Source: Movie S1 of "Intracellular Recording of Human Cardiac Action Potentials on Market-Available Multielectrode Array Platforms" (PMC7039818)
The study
The authors culture human cardiomyocytes derived from induced pluripotent stem cells (Cor.4U, Ncardia) on commercial multi-electrode arrays, record their electrical activity, and test whether short trains of ultra-fast 1,064 nm laser pulses aimed at an electrode can open the membrane of the cells above it.

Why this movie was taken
It is part of the basic description of the culture. It is cited where the authors describe cells grown into a monolayer on Multi Channel Systems arrays with titanium nitride electrodes, before any laser or drug is described. The standard electrodes are 30 µm across, 100 µm apart; the electrode size in this movie is not stated. It is a single-panel optical view with no fluorescent marker described; the reddish colour is not said to report anything. The round structure with a straight track is presumably an electrode and its lead, but nothing is labelled. Frame interval, duration and scale are not given. The identification rests on file order and caption.

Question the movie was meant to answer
What do the cultured cells on the array do when left undisturbed; is there any movement, and if so where and with what timing?

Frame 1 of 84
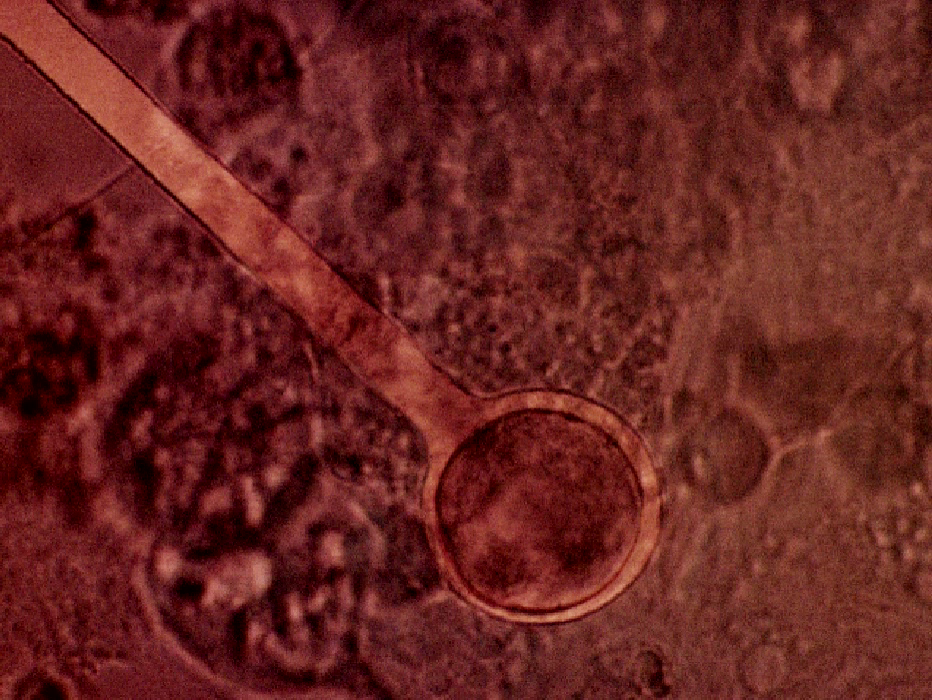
Human cardiomyocytes derived from induced pluripotent stem cells have settled over a recording array, and the question is whether they move on their own when left undisturbed. Cells of this type are known from other work to be immature enough to pace themselves: membrane and calcium-cycling currents drift the cell to threshold, an action potential lets calcium in, the sarcoplasmic reticulum releases more, and the sarcomeres shorten until calcium is pumped away. Gap junctions pass the depolarisation on, so a connected sheet can twitch together, while an electrode beneath it senses the extracellular voltage.

Here the cells form a nearly continuous but uneven layer around what is presumably the electrode and its insulated lead. Granular cytoplasm, probably rich in mitochondria and vesicles, abuts the electrode rim. Flatter, smoother areas lie on the side away from the lead, and coarse, rounded masses beside the electrode are probably thicker clumps or rounded, possibly dying cells. Contrast comes only from unstained cell structure, so borders are hard to trace and neither sarcomeres nor gap junctions can be seen. One still cannot tell rest from contraction; this frame is simply the reference position against which any shortening, and its spread between cells, can be judged.

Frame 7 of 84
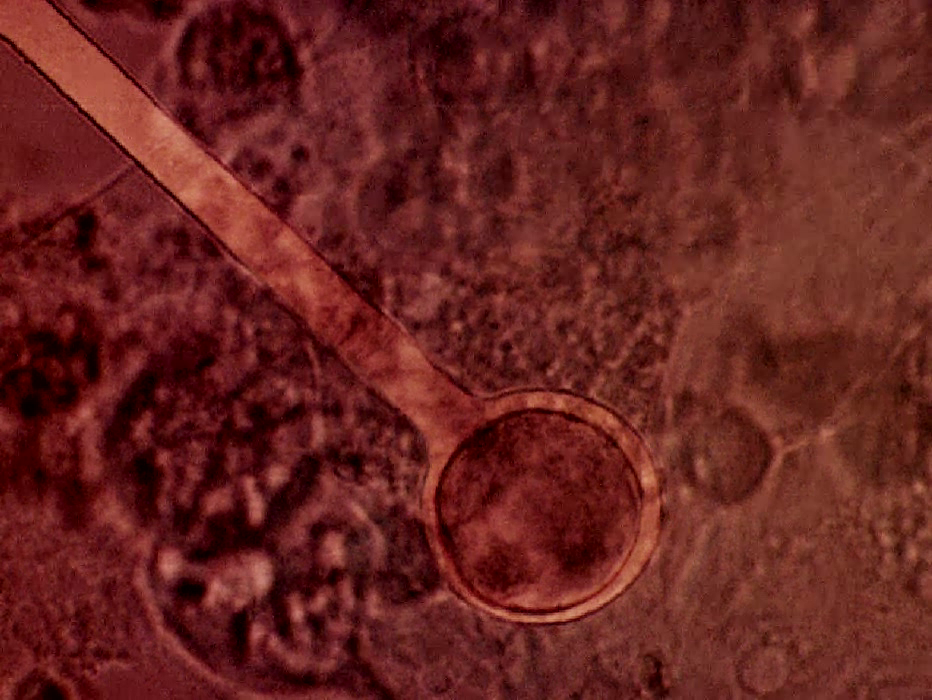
The sheet is partway into a contraction, and it is not confined to one patch. After near stillness through frame 4, the bright cleft between cells far from the electrode starts to move away from the lead at frame 5, and by frame 7 it has travelled about 6% of the electrode's width. The layer between lead and cleft, the granular cytoplasm by the rim and the dark flat cell shift the same way by less. Even the coarse masses on the other side move slightly, while the lead and rim stay put, so the tissue moves and not the stage.

The rounded cell beside the electrode has only begun to shift, and the flat strip beyond it is just starting in a different direction, away from the cleft.

A build-up over a few frames fits calcium release letting sarcomeres shorten and pull on attached neighbours. Displacement alone does not show which cells shorten and which are dragged, and compression blurs fast-moving texture. Whether this is a beat depends on recoil and on recurrence.

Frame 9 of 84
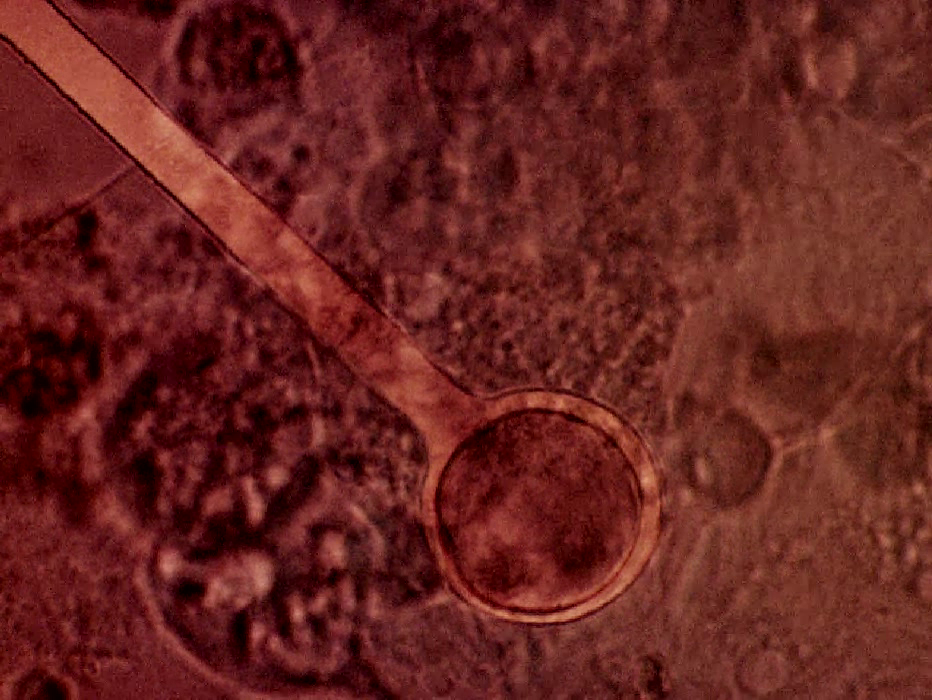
The cells are still shortening and reach about their peak here. Over these two frames the far cleft moves further from the lead, to about 7% of the electrode's width from rest, and the layer between it and the lead, with the granular cytoplasm by the rim, nearly doubles its displacement.

The strongest new motion is beyond the rounded cell. There the flat strip alongside the electrode slides quickly away from the cleft, the cells lying over the electrode shift the same way, and the rounded cell turns to follow. Two parts of the sheet thus pull apart, with the region around the dark flat cell and the rounded cell between them probably being stretched.

A thin cell border also comes into view below the cleft, where none was visible at rest; cells that shorten must thicken or tilt, which would bring such an edge into focus. Cross-bridges are probably still engaging in many cells while calcium is high. Only a return toward the starting position would show relaxation.

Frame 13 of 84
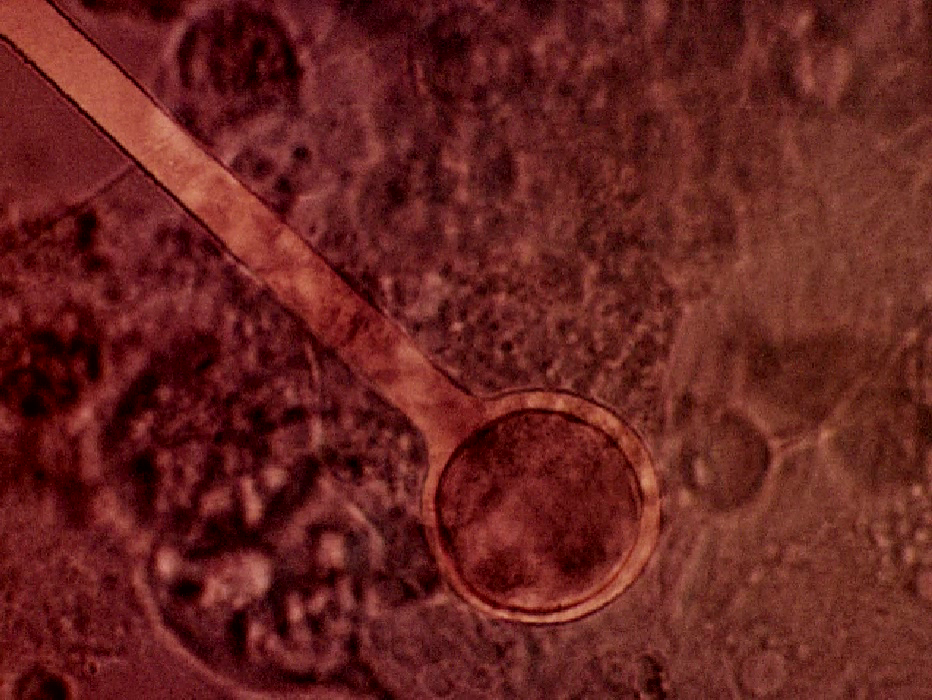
The two sides of the sheet are now out of step: the cells toward the far cleft are relaxing while those flanking the electrode are at full displacement. The cleft begins to come back toward the lead at about frame 10 and by frame 13 has covered nearly half the distance. The layer between it and the lead follows more slowly. The flat strip beyond the rounded cell reaches its maximum, about 5% of the electrode's width, at frames 11 to 13, and the rounded cell and the cells over the electrode peak with it, at about 2%.

The reversal supports a transient contraction over a lasting shift of the layer. Calcium is probably being pumped into the sarcoplasmic reticulum and exchanged out, so cross-bridges detach and stretched neighbours recoil.

The later peak could mean later activation, a longer contraction, or cells drawn along once their neighbours let go. On rigid surfaces, monolayers of these cells show varied contraction profiles despite identical action potentials (PMC9299844), so the lag cannot be read as conduction. One cycle does not yet establish rhythm.

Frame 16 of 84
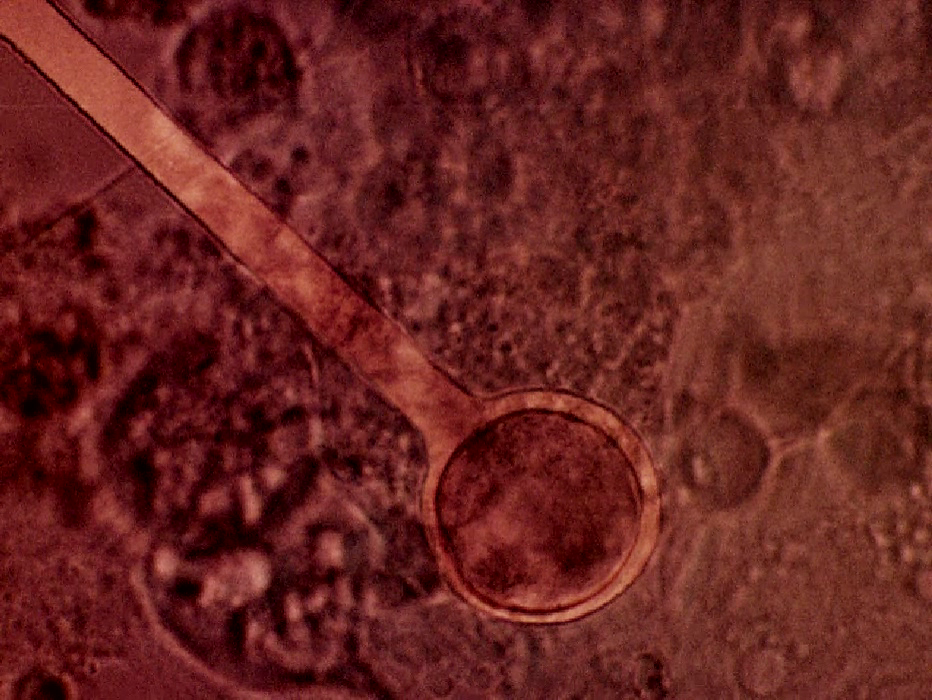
The whole sheet is now in its main recoil. In three frames the far cleft returns most of its remaining distance, toward the lead and the electrode side, and comes close to its resting place. The layer between lead and cleft and the granular cytoplasm by the rim give back about two thirds of what was left. The flat strip beyond the rounded cell, the rounded cell itself and the cells over the electrode have started back as well, but are only about halfway, so they still lag.

The coarse masses, which had shifted slightly one way during the pull, have swung past their starting place by about 1% of the electrode's width. A reversal of that kind fits tissue being dragged first by one neighbour and then by another, though weak shortening of its own is possible.

Falling calcium is probably releasing cross-bridges across the layer, with strained cytoskeleton, matrix attachments and cell junctions pulling the cells back. No second contraction has begun, so rhythm remains untested.

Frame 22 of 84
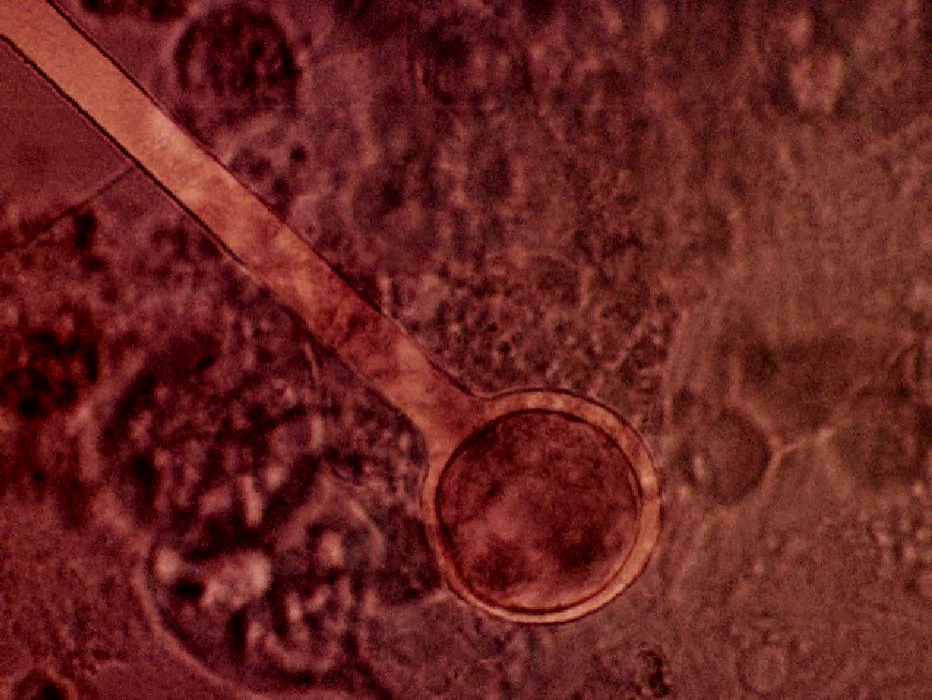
The cells finish relaxing and come to rest. The flat strip beyond the rounded cell recoils quickly until about frame 18, and the rounded cell and the cells over the electrode ease home by about frames 20 to 22, last of all. The coarse masses drift back from their small overshoot. The far cleft was nearly home already, and only wanders by about 1% of the electrode's width. After that the sheet is nearly still.

Mechanical rest need not mean electrical rest. In self-pacing cardiomyocytes known from other work, pacemaker current and sodium-calcium exchange slowly depolarise the membrane while cytosolic calcium stays too low to engage many cross-bridges, and nothing moves until threshold. That is probably happening here, but this view cannot show voltage or calcium. A single twitch followed by silence would look the same so far; only a second pull, in the same direction and place, would establish beating.

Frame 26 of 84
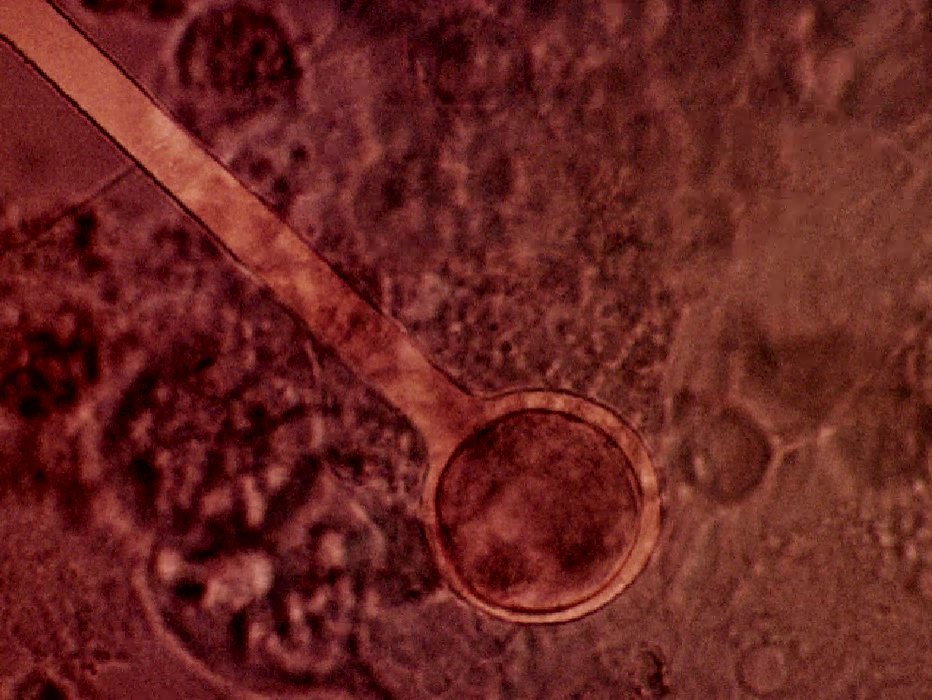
The sheet is contracting a second time. It stays nearly at rest to frame 25, apart from a slight creep of the far cleft, and then, in one frame step, the cleft covers over a third of its eventual travel, away from the lead as before. The granular cytoplasm, the layer between lead and cleft, the rounded cell and the coarse masses have all begun smaller shifts, while the lead and rim stay fixed. The smoothed texture in the flat area is compression of moving tissue, not a cell change.

Recurrence in the same place and direction argues strongly for beating over a single twitch or drift. The membrane has probably reached threshold again, releasing enough calcium to engage cross-bridges in many cells. The pulls are about 20 frames apart, and the moving part of the cycle fills most of that time, with only about five frames of real rest. One interval cannot show regularity. Whether these cells pace themselves or are triggered through gap junctions from outside the view remains open, as does which cells pull and which are dragged.

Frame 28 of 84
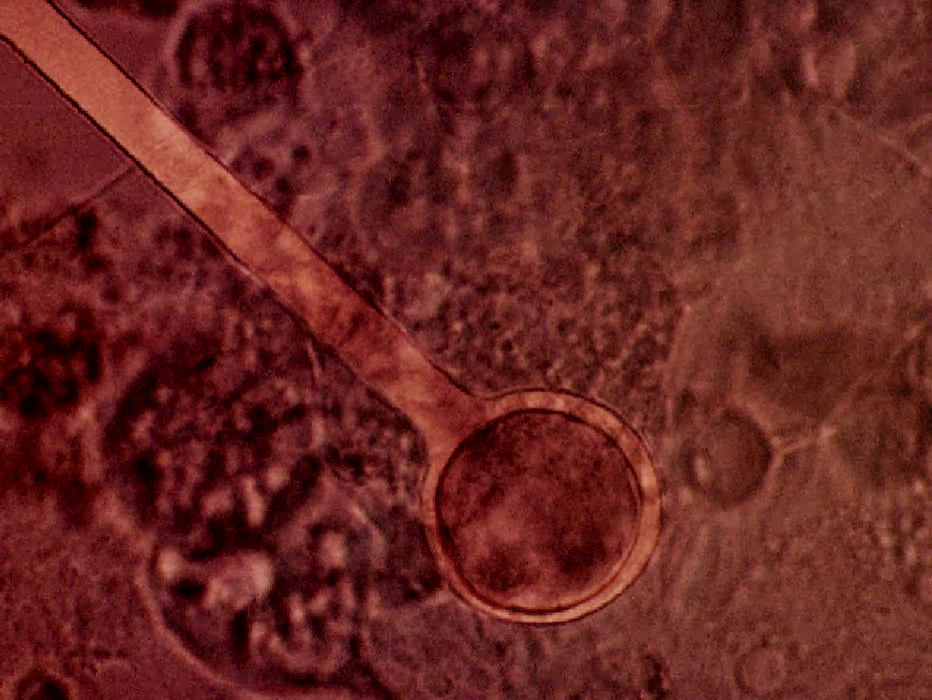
The second contraction is still building and nears its peak. Over these two frames the far cleft roughly doubles its displacement, to more than 7% of the electrode's width, the layer between lead and cleft triples its shift, and the granular cytoplasm more than doubles its own. The flat strip beyond the rounded cell now slides away from the cleft, as it did in the first beat, starting later but moving fast; the cells over the electrode go with it. The thin border below the cleft has come back into view, again suggesting that shortening cells thicken or tilt.

The repeat therefore includes the same order of movement: the side near the cleft first, the side flanking the electrode shortly after. That similarity would fit each action potential releasing a comparable pulse of calcium into cells with fixed mechanical links. In other work, contraction in these cells starts only after calcium has begun to rise (PMC5754453). Calcium and voltage remain unseen here, and recoil has still to show that this cycle completes.

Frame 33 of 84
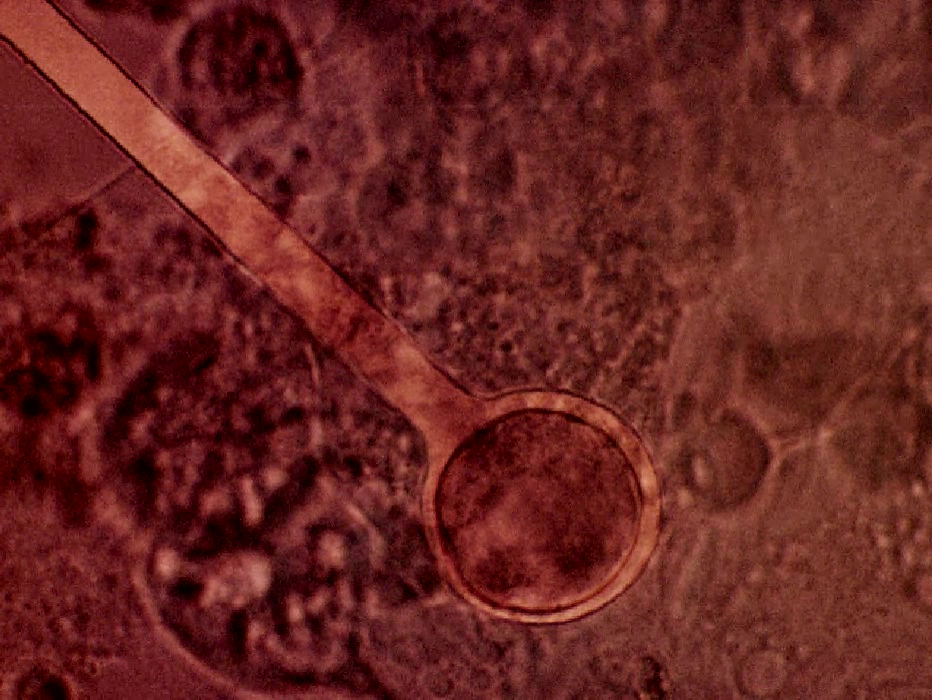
The second beat repeats the split seen in the first: the cells toward the cleft relax while those flanking the electrode stay pulled. Over these five frames the far cleft travels about half-way back toward the lead and the electrode side. The layer between lead and cleft peaks at about frame 29 and then eases. The flat strip beyond the rounded cell reaches its maximum at about frames 30 to 32 and has hardly begun to return; the rounded cell is only now at its greatest shift, away from the cleft. The coarse masses swing slightly back, while lead and rim stay fixed.

A second pull and the start of recoil along the same path make beating well supported. Reuptake into the sarcoplasmic reticulum and sodium-calcium exchange are probably lowering calcium, first or most effectively on the cleft side, or the cells there simply meet more elastic resistance. The small motion of the coarse masses shows that they are mechanically attached to beating cells, without showing that they contract. Two beats still give one interval between onsets, so regularity is untested.

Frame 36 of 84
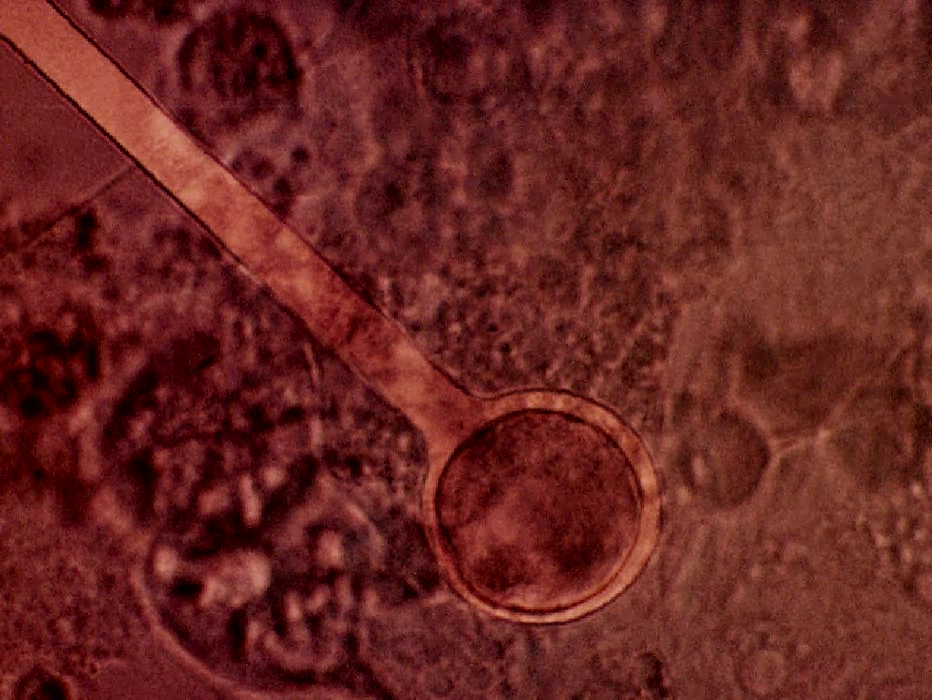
The main recoil of the second contraction sweeps the sheet. In three frames the far cleft returns nearly to rest, and the layer between lead and cleft and the granules at the rim give back about three quarters of their remaining shift. The flat strip beyond the rounded cell, the rounded cell and the cells over the electrode are on their way home but still about 40 to 60% displaced. The coarse masses again overshoot slightly before settling.

The first beat was at the same stage about ten frames after its onset, so the two beats share their whole mechanical course so far, including the order in which regions relax. That would fit similar calcium clearance each time, with cross-bridges detaching while strained cytoskeleton and attachments restore cell length. In other work on such monolayers, relaxation has a fast and a slow phase, attributed to sarcoplasmic reticulum uptake and sodium-calcium exchange (PMC7511828). The late return here could reflect either, or passive viscous recoil; calcium is not visible to separate them.

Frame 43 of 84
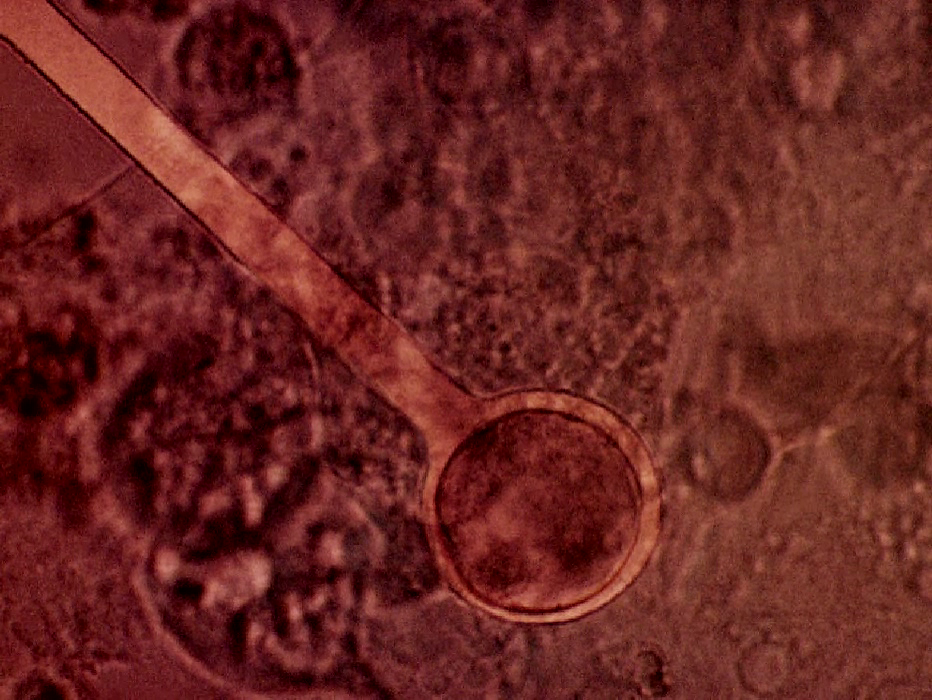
The cells complete their second relaxation and rest. The flat strip, the rounded cell and the cells over the electrode finish returning by about frames 38 to 41, and the coarse masses settle from their small overshoot. The sheet is then nearly still. In the last frames the far cleft creeps by less than 1% of the electrode's width in the direction of the pull, about as much as it did before the second contraction, with no jerk and no clear motion in the granular cytoplasm or the flat strip.

This creep is too small and slow to count as an onset. It could be the first weak force as calcium starts to rise, slow passive settling, or traction from cells out of view that contract a little earlier. Slow diastolic depolarisation is probably carrying these cells, or coupled cells elsewhere, toward threshold. If the interval of about 20 frames holds, the next pull is due within two or three frames.

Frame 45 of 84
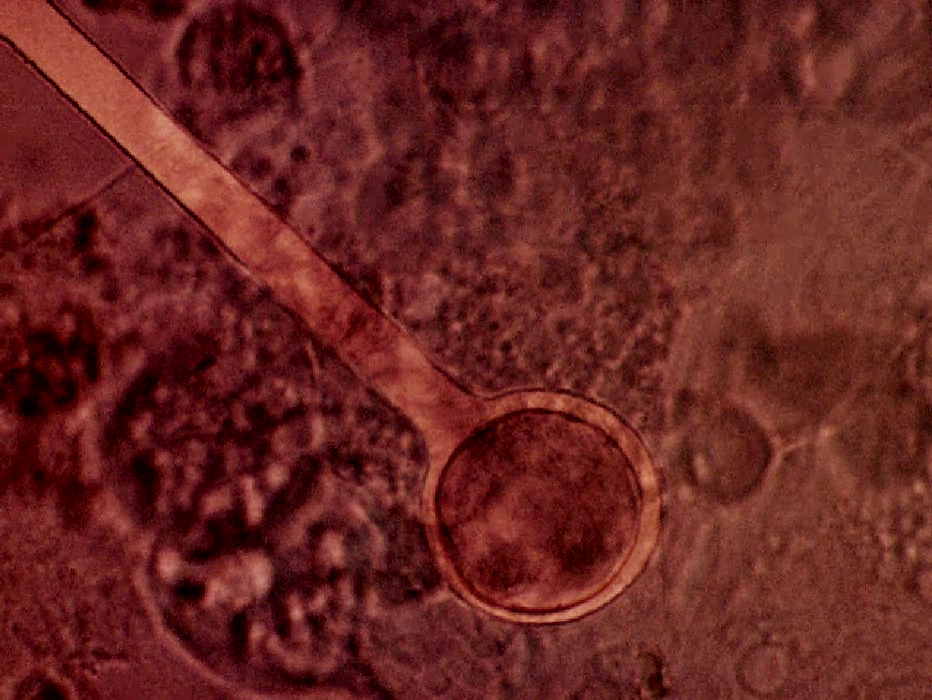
The third contraction begins. The far cleft starts to move at frame 44 and in the next step jumps to about two thirds of its full travel, away from the lead and from the electrode. The granular cytoplasm beside the electrode, the layer between lead and cleft, the rounded cell and, faintly, the coarse masses shift at the same time, so the pull is felt across the sheet from its first frames. The flat strip beyond the rounded cell is again only just starting.

Measured halfway up each pull, the beats fall at about frames 6, 26 and 45, two intervals of 19 to 20 frames, so the rhythm is regular to about a frame. Such spacing would fit one dominant pacemaker, in these cells or in coupled cells out of view, reaching threshold by the same slow depolarisation each time.

Fine texture in the flat cells is lost to compression while they move, which hides individual borders but not the displacement of the larger features.

